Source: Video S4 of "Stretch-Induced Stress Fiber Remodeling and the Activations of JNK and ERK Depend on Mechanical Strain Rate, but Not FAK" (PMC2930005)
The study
The authors grow cells on elastic silicone membranes, stretch the membranes in different patterns and at different rates, and examine the actin stress fibers, cell spreading and the phosphorylation of the MAP kinases JNK, ERK and p38. A mathematical model of stress fiber tension guides the experiments.

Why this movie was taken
It is part of the tests of single step changes in stretch, as opposed to cyclic stretch. Live U2OS human osteosarcoma cells stably expressing GFP-actin (white; it labels stress fibers, with some diffuse signal throughout the cytoplasm) were held under a 10% equibiaxial stretch (equal in all directions in the plane of the membrane) for 4 hours. The stretch was then released at t = 0. Single panel, laser scanning confocal, 60x water-dipping objective, 37°C. The printed clock runs from -2 min (before release) to 48 min; 26 frames, so about 2 min apart if evenly spaced. Scale bar 20 µm.

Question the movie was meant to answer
What do the stress fibers and the cells do, if anything, after a sustained stretch is released?

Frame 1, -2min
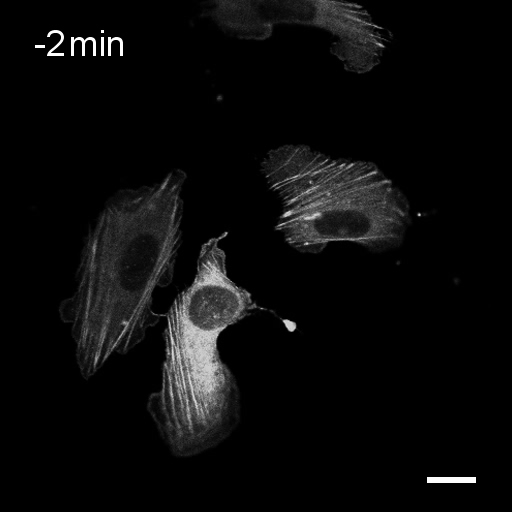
These osteosarcoma cells carry their own contractile load through stress fibers, bundles of actin filaments cross-linked by α-actinin and pulled by myosin II, usually anchored through focal adhesions to the substrate. Only actin is labelled here, so myosin, adhesions and tension itself must be inferred. In other adherent cells, fibers behave as prestressed elements held near a set extension, about 10% in aortic endothelial cells; after a stretch, sliding within the fiber is estimated to restore that level within seconds, with turnover acting more slowly (PMC2656616). Four hours at 10% equibiaxial stretch has probably given these cells ample time to adapt, so the stretched length is now their working length. Releasing the membrane will shorten every fiber at once, whatever its direction, and tests whether fibers go slack, buckle, disassemble or re-tension.

Just before release, the cells are spread and their fibers are straight, as expected for bundles under tension. The two flanking cells hold long parallel fibers, many ending at the cell edge where adhesions would be. Each cell has its own fiber axis, consistent with a stretch that favours no direction. The central cell runs fibers along one flank into a broad lamella, amid abundant diffuse actin, which may be partly unpolymerised or simply reflect a thicker body and higher expression. Its thin, bulb-tipped process may be a retraction remnant.

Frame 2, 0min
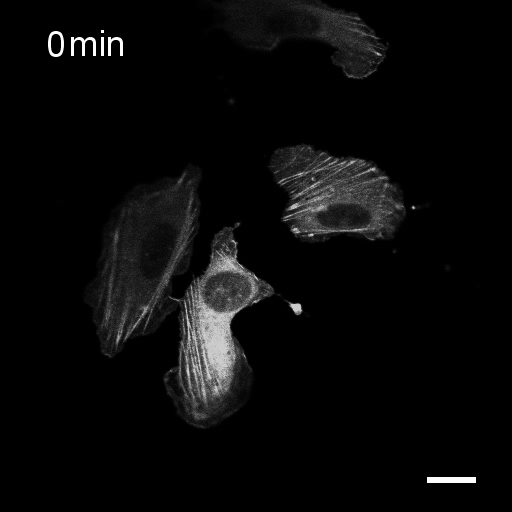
The substrate has recoiled, and the attached cells have shortened with it. The central and left cells are about 9% shorter along their long axes, the right cell narrows in both dimensions, and small specks lying on the membrane between the cells have moved 9% closer together. That is the 9% expected when a 10% stretch is undone, so the cells shortened passively with the membrane; active contraction is not needed to explain it.

The main fiber bundles survive this first step, still parallel and mostly straight. Their tension has probably dropped sharply, but straightness suggests that shortening has not used up all their prestrain, or that myosin took up the slack before this scan. In other cells, buckling was reported only for a faster, larger shortening, about 26% in under five seconds (PMC9101353), so straight fibers after this release are not surprising. The finer actin at the central cell's narrow end looks more broken and curved, perhaps an early local loss of tension. Dimmer, softer fibers in the left cell could reflect a focus shift on release, so they are not yet evidence of disassembly.

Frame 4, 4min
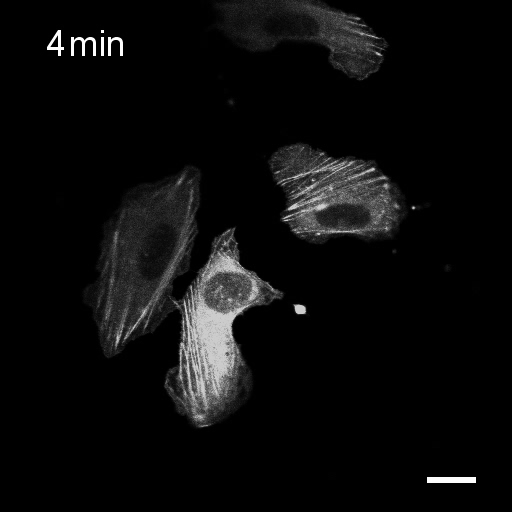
The stress fibers hold through the first four minutes after release. The cells keep their shortened lengths, and the main bundles stay parallel and straight without progressive buckling or fading, as if the fibers still carry some tension. Myosin II sliding may already be taking up residual slack and rebuilding it, but actin alone cannot show this. The left cell's bundles persist too, which argues against disassembly as the cause of their earlier dimness.

The margins remodel faster than the bundles. The central cell's narrow end changes from a ragged, curled tip to a taut-looking point containing a fine actin mesh, so the local slackness suspected earlier was at most brief. Its side corner extends slightly toward the bulb, while the connecting thread is no longer detectable by 2 min; the thread has probably broken or thinned out, leaving a rounded remnant, although it could have left the focal plane. Actin also gathers at the broad end, where the fibers converge, perhaps at adhesions. None of the cells shows clear overall respreading.

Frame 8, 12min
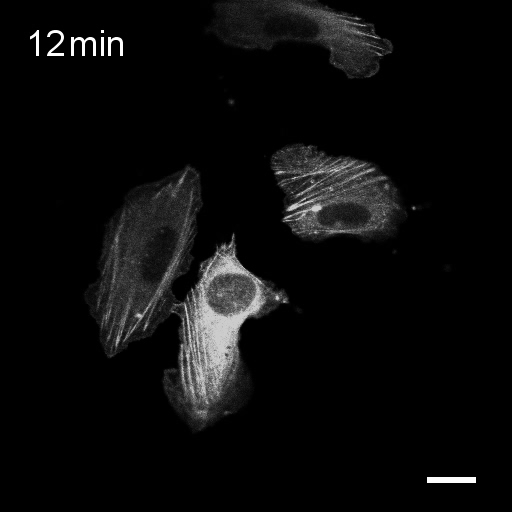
The stress fiber arrays come through twelve minutes without general disassembly. Bundles in all three main cells stay straight, and the left cell keeps its length, so slack is either absent or already taken up, probably by myosin sliding; in compressed RPE-1 cells fibers recover this way over about five minutes (PMC9101353). Tension remains unmeasured. The right cell has begun to add to its array: at the edge of the lobe beside its outermost bundle, a short actin plaque strengthens from about 6 min, probably a growing adhesion, and a faint new fiber starts to run inward from it.

The central cell reorganises its edges. Its side corner reaches out while the actin-rich bulb moves in; a short stalk joins them at 6 min, they meet by 8 min, and by 10 min the bulb has gone, leaving a bright spot at the corner and a faint outward thread. The cell has probably reabsorbed the bulb along a retraction fiber, so my earlier suggestion that it was severed now looks wrong. The narrow end meanwhile draws in about 2 µm to a few spikes and the broad end pushes out to a point, more like slow migration than respreading.

Compact actin spots also brighten beside fibers in both flanking cells; actin alone does not reveal their origin.

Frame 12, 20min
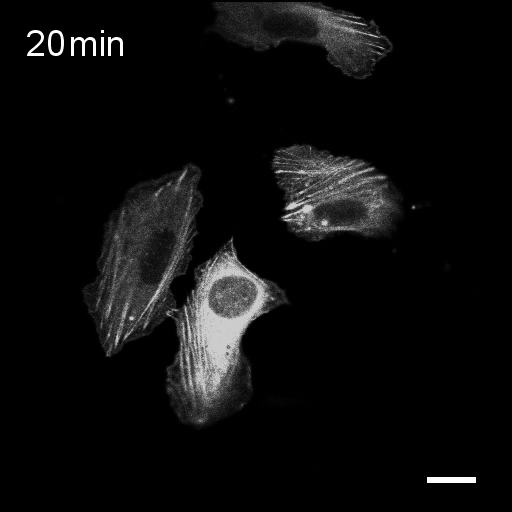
The right cell is now rebuilding its stress fibers one bundle at a time. From the plaque at the lobe's edge a new bundle has grown inward to roughly 20 µm, joining the main array, while the older bundle anchored just beside it has faded to a trace since about 16 min. Finer fibers fan out from other small plaques along the lobe. Load may be passing from one adhesion set to another, turning the cell's average fiber axis by about 4°. The remaining bundles in all three cells stay straight, so this looks like turnover within a tensed array, not slackening. The left cell keeps its length; its sharper fibers at 20 min may reflect focus.

The central cell has shortened by about 3 µm since 12 min as both ends draw in. Its spikes consolidate into one point, and an actin-lined, inwardly curved edge joins that point to the side corner. In other adherent cells, such arcs form where contractile tension pulls between adhesions, so this edge is probably under tension. The lamella fills its side notch by 16 min and briefly lines that margin with dense actin at 18 min, probably a ruffle. Its broad tip draws back slightly, so my suggestion of slow migration looks premature.

The actin spot in the left cell leaves its fiber, mostly after 18 min, and the right cell gains another beside its nucleus. They may be mobile actin-coated vesicles or aggregates.

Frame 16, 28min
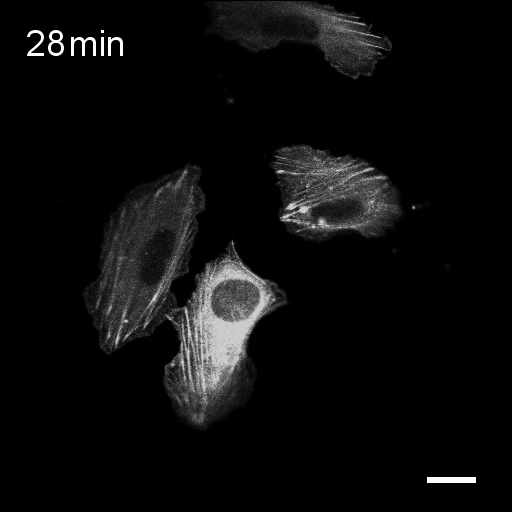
The right cell's stress fibers keep turning over at 28 minutes. The new bundle and its fan of finer fibers now hold the lobe, the long oblique fibers that filled the space next to them have thinned out, and the array is separating into a set near the lobe and a set beside the nucleus; its lower-edge bundle still runs the length of the nucleus. In U2OS cells, fibers under tension are kept and thickened while those without it are dismantled (PMC4714978), which may be the selection at work here. Bundles in the central and left cells stay straight, and no cell regains its stretched length, so their fibers have probably settled at a workable tension on the shorter substrate. Crisper fibers in the central cell and faint filaments over its nucleus may come from a slightly lower focal plane rather than new assembly.

The central cell keeps remodelling locally. Its broad lamella widens modestly, while the narrow end thins to a spike with curved actin just behind it and the nucleus shifts about 2 µm toward the lamella. This could be weak polarisation, but it is too small to call migration. On the flank facing the left cell, a looped protrusion opens into short, straight spikes that reach the neighbour's edge, probably filopodia or retraction fibers; actin cannot show whether a junction forms.

The left cell's actin spot drifts further toward the cell end, supporting a mobile structure.

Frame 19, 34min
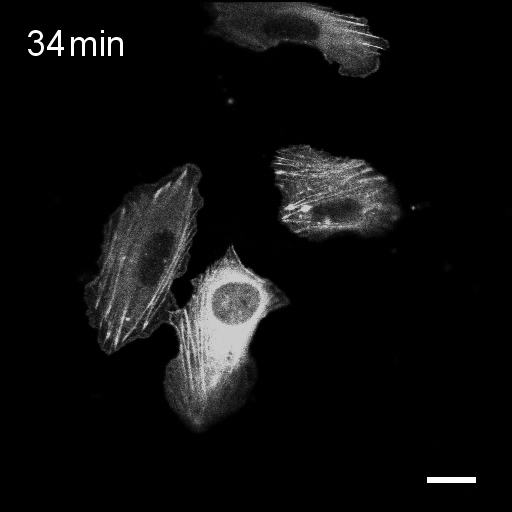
The central and left cells hold their stress fibers steady 34 minutes after release, with straight bundles that are probably near a steady tension. The right cell goes on reorganising: the space between its lobe-side set and its nuclear set stays thinly crossed by fibers, and its lower-edge bundle persists but is starting to lose contrast. The left cell's fibers look sharper while the central lamella's blur and the filaments over its nucleus vanish, which fits an uneven focus shift better than assembly or loss; the right cell's change is different, since it builds in one direction over many frames.

The central cell creeps slowly toward its lamella. Its narrow spike and nucleus each move about 1 to 1.5 µm that way while the broad tip advances slightly, all small against the stationary left cell. Continued movement in the same direction makes weak polarisation more plausible, probably through rear retraction with slight forward protrusion.

On the flank facing the left cell, the spikes become a small web bordered by a curved actin edge and stay at the neighbour's margin. That suggests tension on a persistent anchor, though whether to the substrate or the neighbour is unclear. The left cell's actin spot barely moves now.

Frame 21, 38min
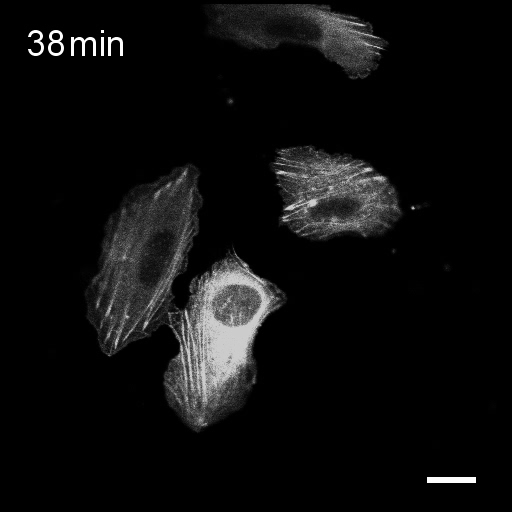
The right cell is dismantling the bundle along its lower edge at 38 minutes. That bundle has been drifting in from the edge toward the nucleus, and since 34 min its contrast against the surrounding actin has fallen by about 40%, while short oblique fibers appear along the margin it is leaving. Loss of anchorage or of tension could both cause this; actin alone cannot tell. The central cell's bundles still run straight toward its broad tip, and no cell regains its stretched length. Fibers over the central cell's nucleus and in its lamella reappear as the left cell's fade, repeating the earlier focus pattern, so I would not read this as new assembly or loss.

The central cell's creep has nearly stalled: the broad tip and the spike's end hold position while the nucleus moves less than 1 µm. Its side corner draws in by about 1 µm, and the curved edge between corner and spike carries a distinct actin cable, probably contractile. The flank below the spike extends a small ribbed lobe. The web near the left cell opens into fine struts, still anchored.

The right cell's bright actin spot moves 3 to 4 µm inward beside its fiber, supporting a mobile structure rather than a fixed part of the bundle.

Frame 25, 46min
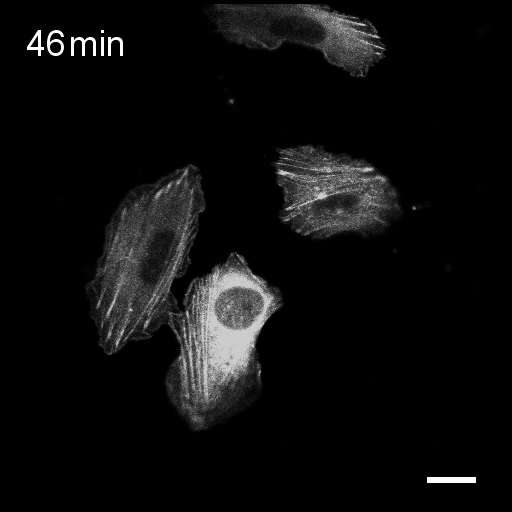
The right cell has remade its stress fiber array 46 minutes after release. Its lower-edge bundle has gone by about 44 min, leaving short oblique fibers, while its lobe-side fibers have drawn together into thick bundles that cross the cell between strong plaques at both edges, and one long bundle passes over the nucleus. Neighbouring actin bundles fuse laterally in other U2OS cells (PMC4714978), so fusion may contribute. The average fiber axis has turned several more degrees in eight minutes. Bundles in the other two cells persist, straight, and no cell regains its stretched length, so there is selective turnover without respreading. The left cell's fibers sharpen while the central lamella and its tip blur, as in earlier focus shifts.

The central cell's creep resumes, so my "nearly stalled" was only a pause. Its spike collapses into a blunt point about 3 µm back by 42 min, and the nucleus shifts 1 to 2 µm toward the lamella, whose side widens slightly. The side corner also draws in, probably under contractile pull. The ribbed flank lobe now carries longer parallel fibers continuous with the main array, perhaps local bundling of new actin, and narrows the gap to the left cell; the web stays anchored.

The actin spots travel a few micrometres, the left cell's now back from the cell end, favouring mobile cargo or aggregates.

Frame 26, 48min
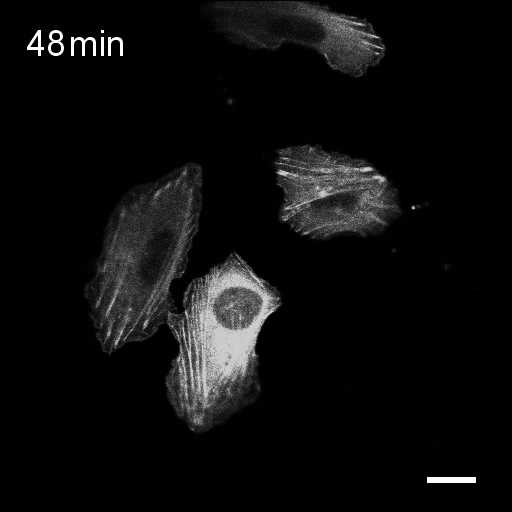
The stress fibers end the movie as straight, continuous bundles in all three main cells, but they are not all the same bundles. The left cell's array is much as it began and the central cell's bundles still run along their flank, whereas the right cell's average fiber axis has turned about 15° since release through gain and loss of individual bundles. No cell has regained its stretched length. In these last two minutes the central cell's fibers sharpen toward the broad tip and filaments reappear over its nucleus while the left cell's blur, repeating the earlier focus pattern.

The central cell's outline barely moves. A thin, straight actin cable now stands out between its narrow tip and side corner, probably a contractile bundle under tension, though focus may sharpen it. The web beside the left cell stays anchored. The right cell's bright spot looks split into smaller, dimmer ones, which would suit a loose aggregate, but focus could also explain this.

Overall, the cells shortened once with the membrane without lasting slackness, so any lost tension was probably restored by myosin sliding, and slower bundle turnover followed. Buckling lasting only seconds could have been missed between frames, and tension was never measured.

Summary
U2OS cells carry contractile load through stress fibers, actin bundles pulled by myosin II and usually anchored at adhesions. At -2 min, after 4 hours at 10% stretch, fibers were straight and each cell had its own axis. By 0 min, the cells had shortened about 9%, matching the 9% recoil of specks on the membrane, so passively, yet kept their arrays. No lasting slackness or wholesale disassembly followed. Myosin sliding probably took up any slack, as it is thought to do within about five minutes in compressed RPE-1 cells (PMC9101353), but neither myosin nor tension was measured.

Slower remodelling came next. The central cell absorbed its bulb by 10 min, filled its side notch and drew in its narrow end about 11 µm by 48 min, shortening from 84 to 75 µm. Its nucleus moved roughly 7 µm toward the lamella, so the cell became shorter and slightly wider, and fibers extended along the flank beside the nucleus. The right cell rebuilt its array: a plaque at its lobe from 6 min seeded a new bundle by 20 min as the neighbouring one faded, oblique fibers thinned, and the lower-edge bundle faded from about 28 min and was gone by 44 min. Its mean fiber axis turned about 15°. The left cell changed least.

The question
The cells recoiled once with the substrate, and their stress fiber arrays persisted, shorter but straight; none of the three main cells regained its stretched length over 48 min. Frames at -2, 0 and 4 min show the recoil and fiber survival; 12, 20, 34 and 44 min show bundle replacement in the right cell.

The movie answers partly. It argues against sustained buckling, general loss of fibers or cell-wide retraction, but buckling between frames could be missed, and focus shifts limit judging single fibers in the left and central cells. It does not show whether tension fell and recovered. The later remodelling need not be a response to release: in the companion movie of a step stretch without release, one cell's fibers turned by about 25° in a similar time. There is no unstretched control.

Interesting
1. The right cell replaces bundles one by one, starting from a new edge plaque beside an older bundle that then fades, and ends with fewer, thicker bundles. In U2OS cells, bundles fuse laterally, and fibers without tension are dismantled (PMC4714978), so adhesions may turn over selectively. I am confident of the reorganisation, less of the merging and of any link to release. Z-stacks with labelled paxillin and α-actinin, beside unreleased and unstretched controls, would test it.

2. The central cell's actin-rich bulb travels to the side corner, joined by a short stalk at 6 min, and disappears by 10 min. The cell probably reabsorbs it along a retraction fiber. I am fairly sure they merge, unsure whether release triggers it. A membrane marker, photoactivation of actin in the bulb and myosin inhibition would test continuity and mechanism.

3. Bright actin spots appear and move a few micrometres in both flanking cells. They could be actin-coated vesicles or aggregates, perhaps holding material from remodelled fibers. I am confident they move, unsure of their identity. Faster imaging with endosomal and cofilin markers, plus photoconversion of fiber actin, would distinguish these.

